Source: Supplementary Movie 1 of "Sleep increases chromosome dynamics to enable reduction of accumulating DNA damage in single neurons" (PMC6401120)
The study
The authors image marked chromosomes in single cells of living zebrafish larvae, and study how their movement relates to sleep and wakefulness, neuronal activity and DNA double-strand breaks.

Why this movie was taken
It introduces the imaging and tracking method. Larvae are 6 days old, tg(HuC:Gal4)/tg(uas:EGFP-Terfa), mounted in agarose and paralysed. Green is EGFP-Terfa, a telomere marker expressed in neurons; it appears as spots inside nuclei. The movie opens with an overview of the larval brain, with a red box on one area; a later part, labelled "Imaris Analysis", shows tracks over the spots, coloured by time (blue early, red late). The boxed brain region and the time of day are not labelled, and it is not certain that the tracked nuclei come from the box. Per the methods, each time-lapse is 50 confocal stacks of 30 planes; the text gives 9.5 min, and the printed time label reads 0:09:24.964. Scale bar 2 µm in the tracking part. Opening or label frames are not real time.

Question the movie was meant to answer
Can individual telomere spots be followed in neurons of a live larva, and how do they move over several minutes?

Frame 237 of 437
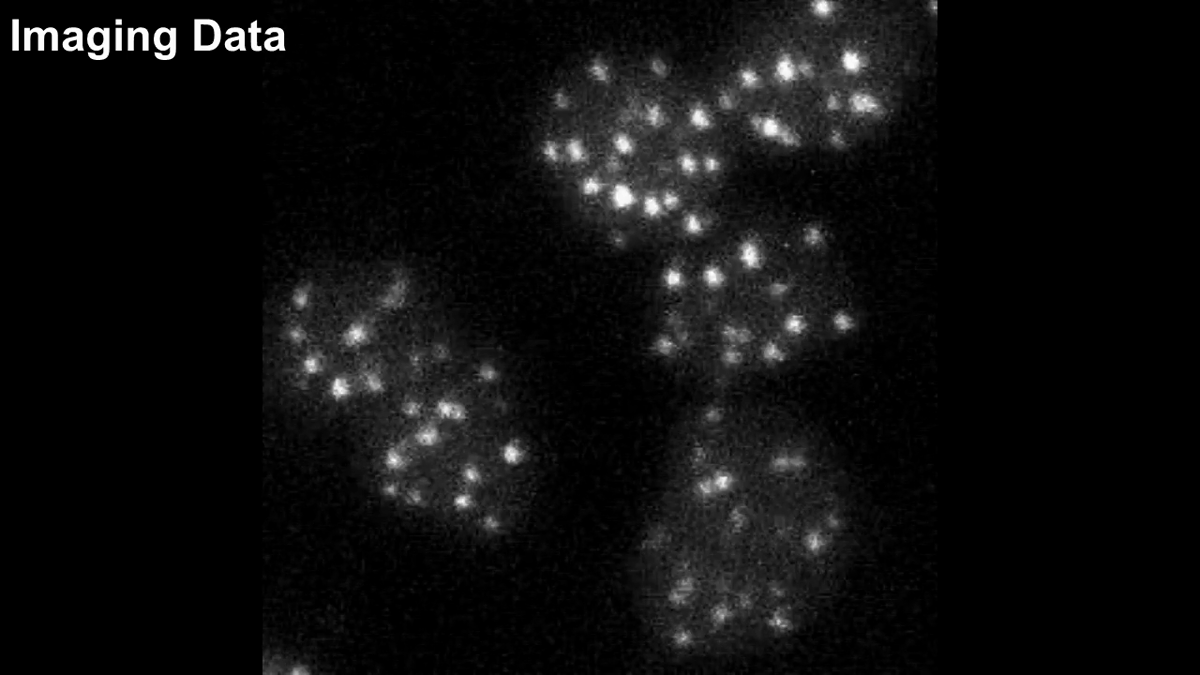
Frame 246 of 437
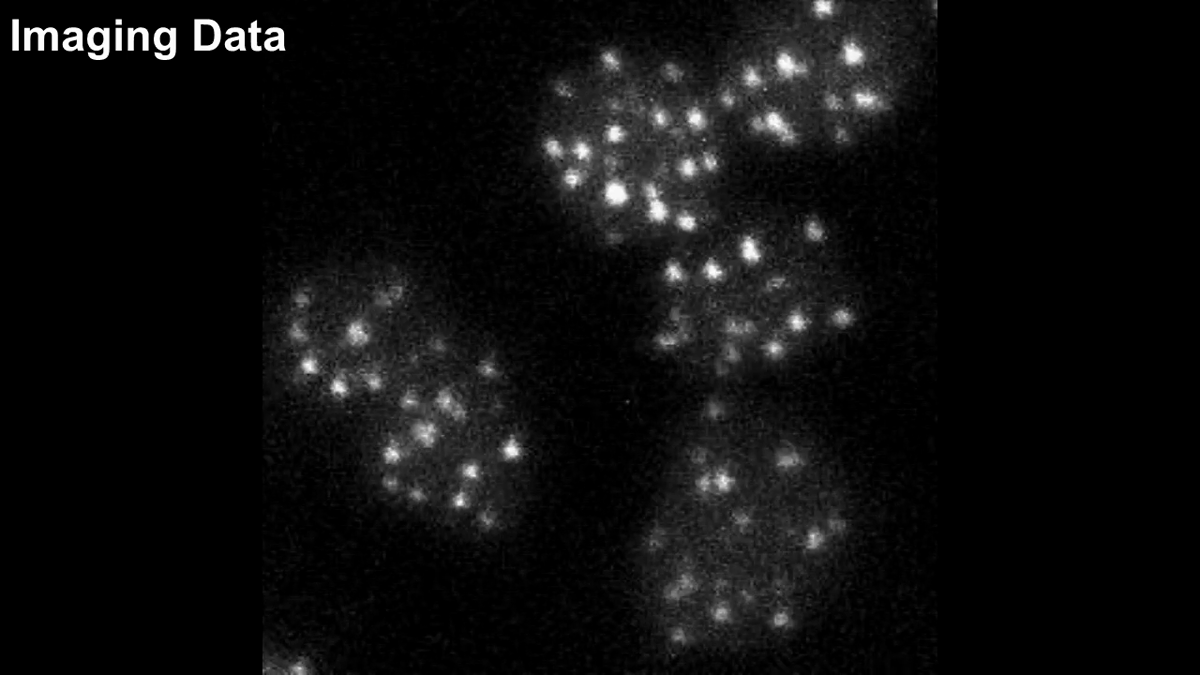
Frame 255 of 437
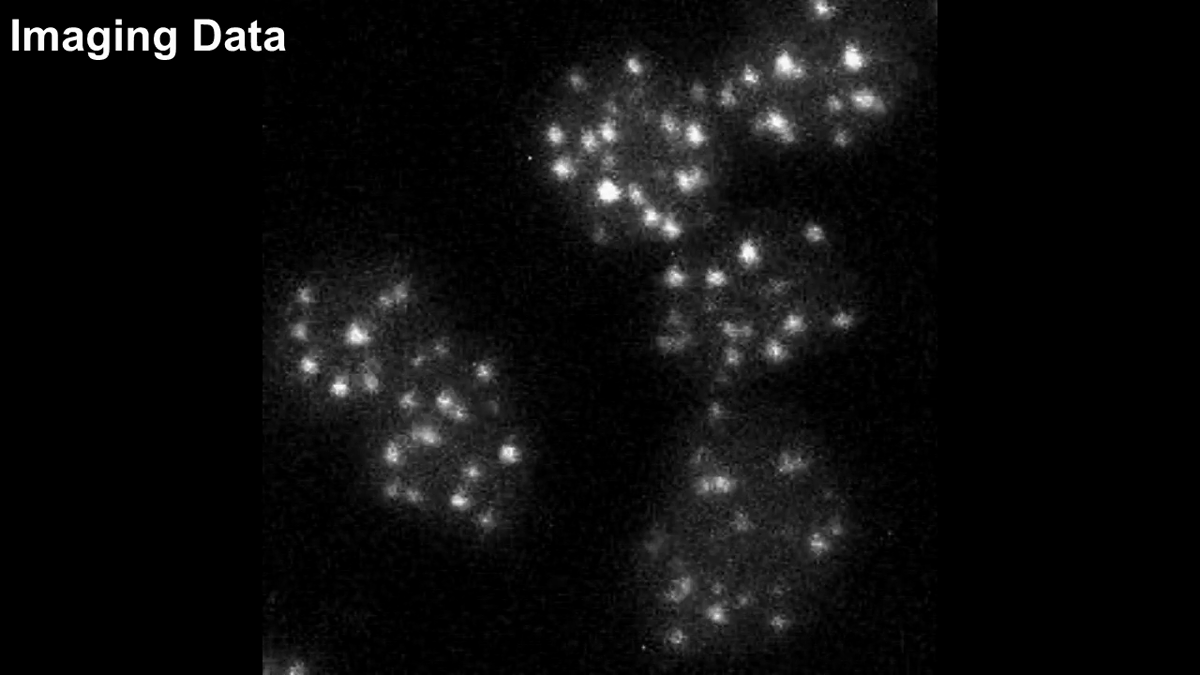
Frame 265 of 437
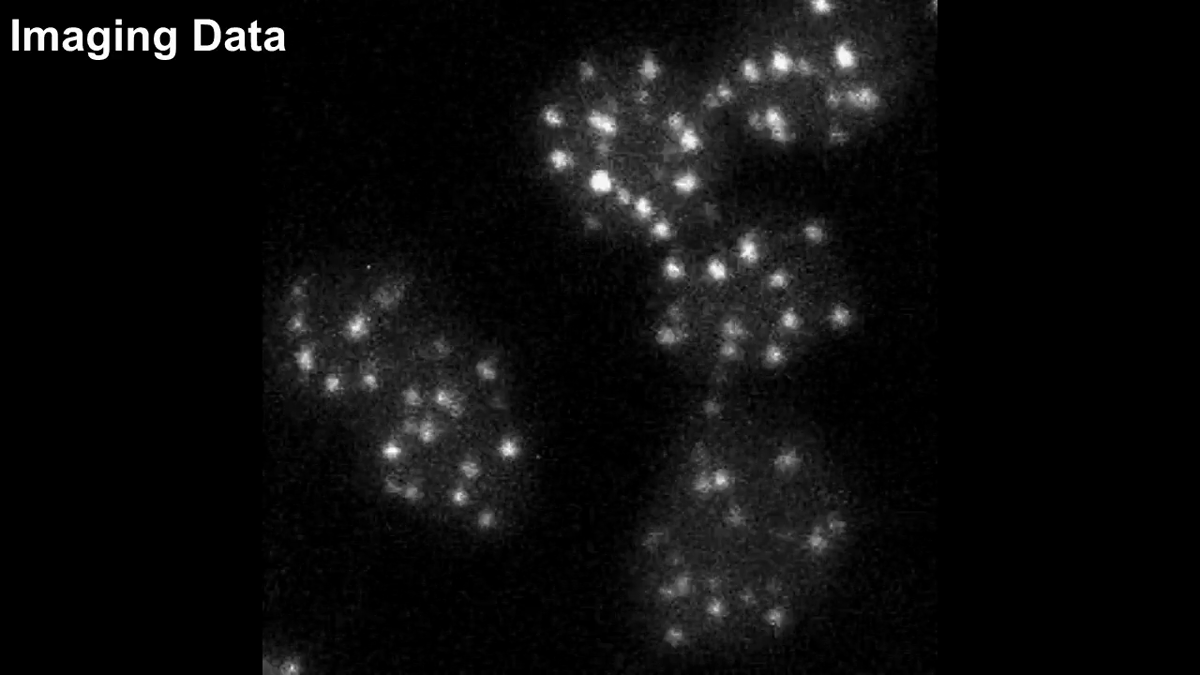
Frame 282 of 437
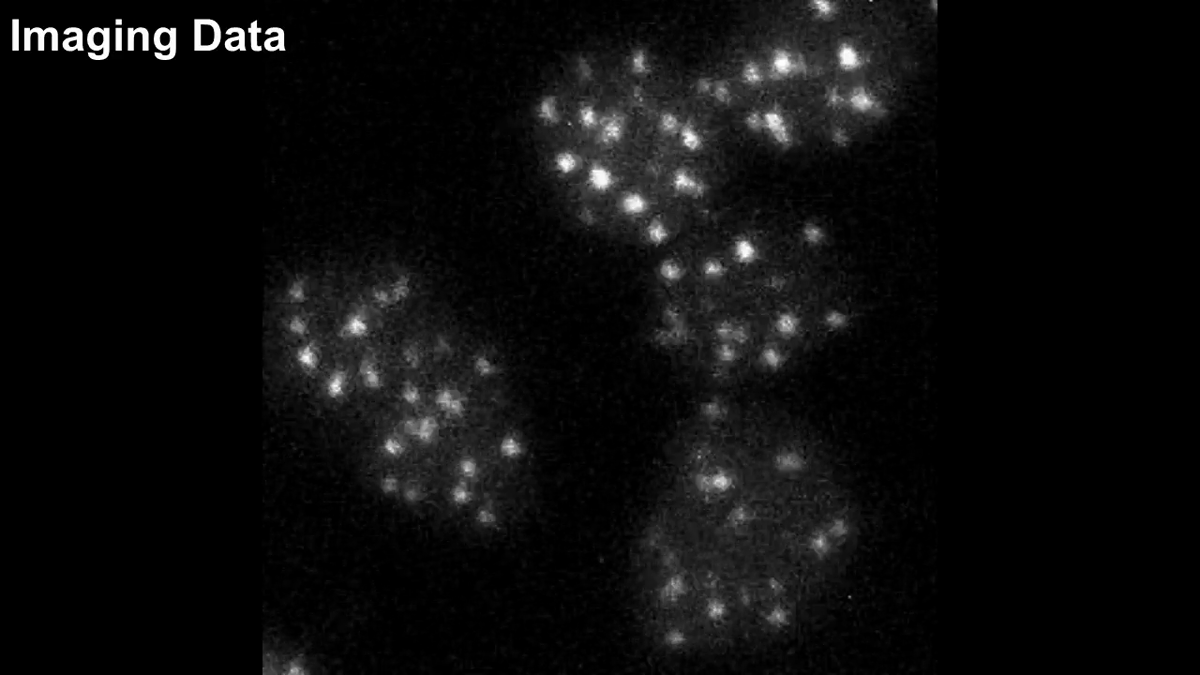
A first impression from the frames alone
One neuronal nucleus turns by about 20 degrees while its neighbours do not, then partly swings back. Seen: upper telomeres move right, the right flank descends, the lower row moves left and the left flank rises, over several successive stacks. The nuclei below barely turn. The oblique tracking view replays the turn at about 7 min 20 s to 8 min 40 s, after shared drift is largely removed. Inference: a local torque acts on this nucleus, for example motors pulling through LINC links, or elastic strain in the soma or an adjacent process is released. Light-induced stress is another possibility, because the turn comes late in a recording that has lost about a third of its signal. The partial recoil suggests an elastic element. Rotation of a differentiated neuron's nucleus within a minute or two is not part of the background, and it would inflate telomere mobility.

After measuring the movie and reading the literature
One neuron's nucleus suddenly turns in place
In a paralysed zebrafish larva, one of six imaged neuronal nuclei turned about 25 degrees in the image plane in roughly 80 seconds, after minutes with little such turning, while the other five turned three degrees or less.

Two things cannot be tested here: what drives the turn, and whether the nucleus alone or the whole cell body turns. There is no membrane, envelope or microtubule label, and this is one event in one larva.

What is seen: telomere spots act as landmarks, and six nuclei share the same stacks, so five serve as controls. In one of six nuclei the in-plane angle stays within about four degrees for 32 stacks, then changes by 25.9 +/- 2.1 degrees in seven stacks, about 80 seconds. All 16 outer spots turn the same way. The five others turn 1.0 to 2.7 degrees in-plane, and the centre of the turning nucleus barely shifts. Registration without spot linking agrees and recovers synthetic turns, and the separately rendered tracking part replays the event. Stage rotation does not explain it.

Several results narrow the claim. A flat turn leaves 12 pixels of residual, two to three times the neighbours'. A rigid 3D fit cuts it to about 5, with roughly 34 degrees in total, so the nucleus probably tilted too. Tilt is poorly fixed by a projection: the same fit allows the neighbours 5 to 29 degrees, so they are shown still only in-plane. The nucleus was already more mobile than its neighbours before the turn, and one neighbour turned about six degrees early on. Registration scores were low, and an unlinked spot match nearly tied at -56 degrees. The 'swing back' is only 3.6 +/- 1.2 degrees, weak support for an elastic spring.

Cytoskeletal torque is the leading guess, because motors turn nuclei in migrating granule cells and Nesprin-2 loss reduces this. A push from an unlabelled neighbour, whole-soma rotation and light stress after a 35% signal loss remain open.

No other movie shows the turn directly. Movie 2 shows none, Movie 3 no sign, and Movie 4 only a swinging blur axis that suggests a display rotated to follow a tumbling nucleus.

The authors knew the phenomenon: Methods exclude cells whose entire nucleus rotated and correct the rest, and this nucleus alone carries no tracks. Figs 1-5 and Supplementary Figs 1 and 3 do not plot it. Mouse neurons also rotate their chromatin in vivo, seen after 24 hours.

What is left as new is small: one well-controlled, time-resolved example in a zebrafish brain. Counting the discarded cells, with membrane and envelope markers and varied light dose, would show whether it matters.

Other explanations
(1) Stage, specimen or scan rotation: <2%. Against: neighbours in the same stacks turn 1-3 deg in-plane. 
(2) Mis-linking or projection illusion: ~3%. For: low registration scores, near-tie at -56 deg without linking. Against: smooth multi-stack progress, two renderings, 16/16 same sense.
(3) Internal chromatin rearrangement rather than rigid rotation: ~5% as main cause. For: 5.2 px left after the 3D fit. Against: one rotation takes most of the motion.
(4) Whole soma turns, or an unlabelled cell or process pushes it: ~30%. For: nothing excludes it. Against: labelled neighbours are barely displaced.
(5) Light stress or a dying cell: ~15%. For: late, after 35% signal loss. Against: no brightness step; five similarly imaged nuclei do not turn.
(6) Elastic release: ~5%. Against: recoil only 3.6+/-1.2 deg of ~26.

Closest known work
PMC8099114 (opened, passages) is nearest: rotational movement of chromatin in many mouse neurons in culture, slice and in vivo; photolabelled lines preserved but rotated at 24 h. Same: whole-chromatin rotation in post-mitotic neurons in vivo. New here: one turn resolved over ~80 s with neighbours as controls, in larval zebrafish.
PMC6401120 (source, opened): acknowledges and excludes rotating nuclei.
PMC7080992 (opened): frequent nuclear rotation in migrating cerebellar granule cells, ascribed to kinesin/dynein. Here: little translation, cell type and migration state unknown.
PMC11310688 (opened): Nesprin-2 loss reduces rotations over 10 deg in granule cells in culture.
PMC10022681 (opened): no match for 'rotation'.
From memory, untested: De Boni and colleagues on rotation in cultured sensory neurons.

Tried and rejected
Stage rotation and mis-linking as main cause. Strong elastic recoil. In-plane counter-rotation of neighbours: none. Display rotation in Movie 1: N1 blur axis stays 163-172 deg. Dropped after re-check: 'nearly still for six minutes' (N1 was more mobile than neighbours) and a pure in-plane turn (12 px residual; 3D fit better). Movie 2 control run: imposed 0, -20, -10, 10, 20 deg returned 3, 18, 9, 15, 24 in size, so turns under ~5 deg would be missed. No zebrafish report of rotating neuronal nuclei seen in the searches, which cover open titles and abstracts only.

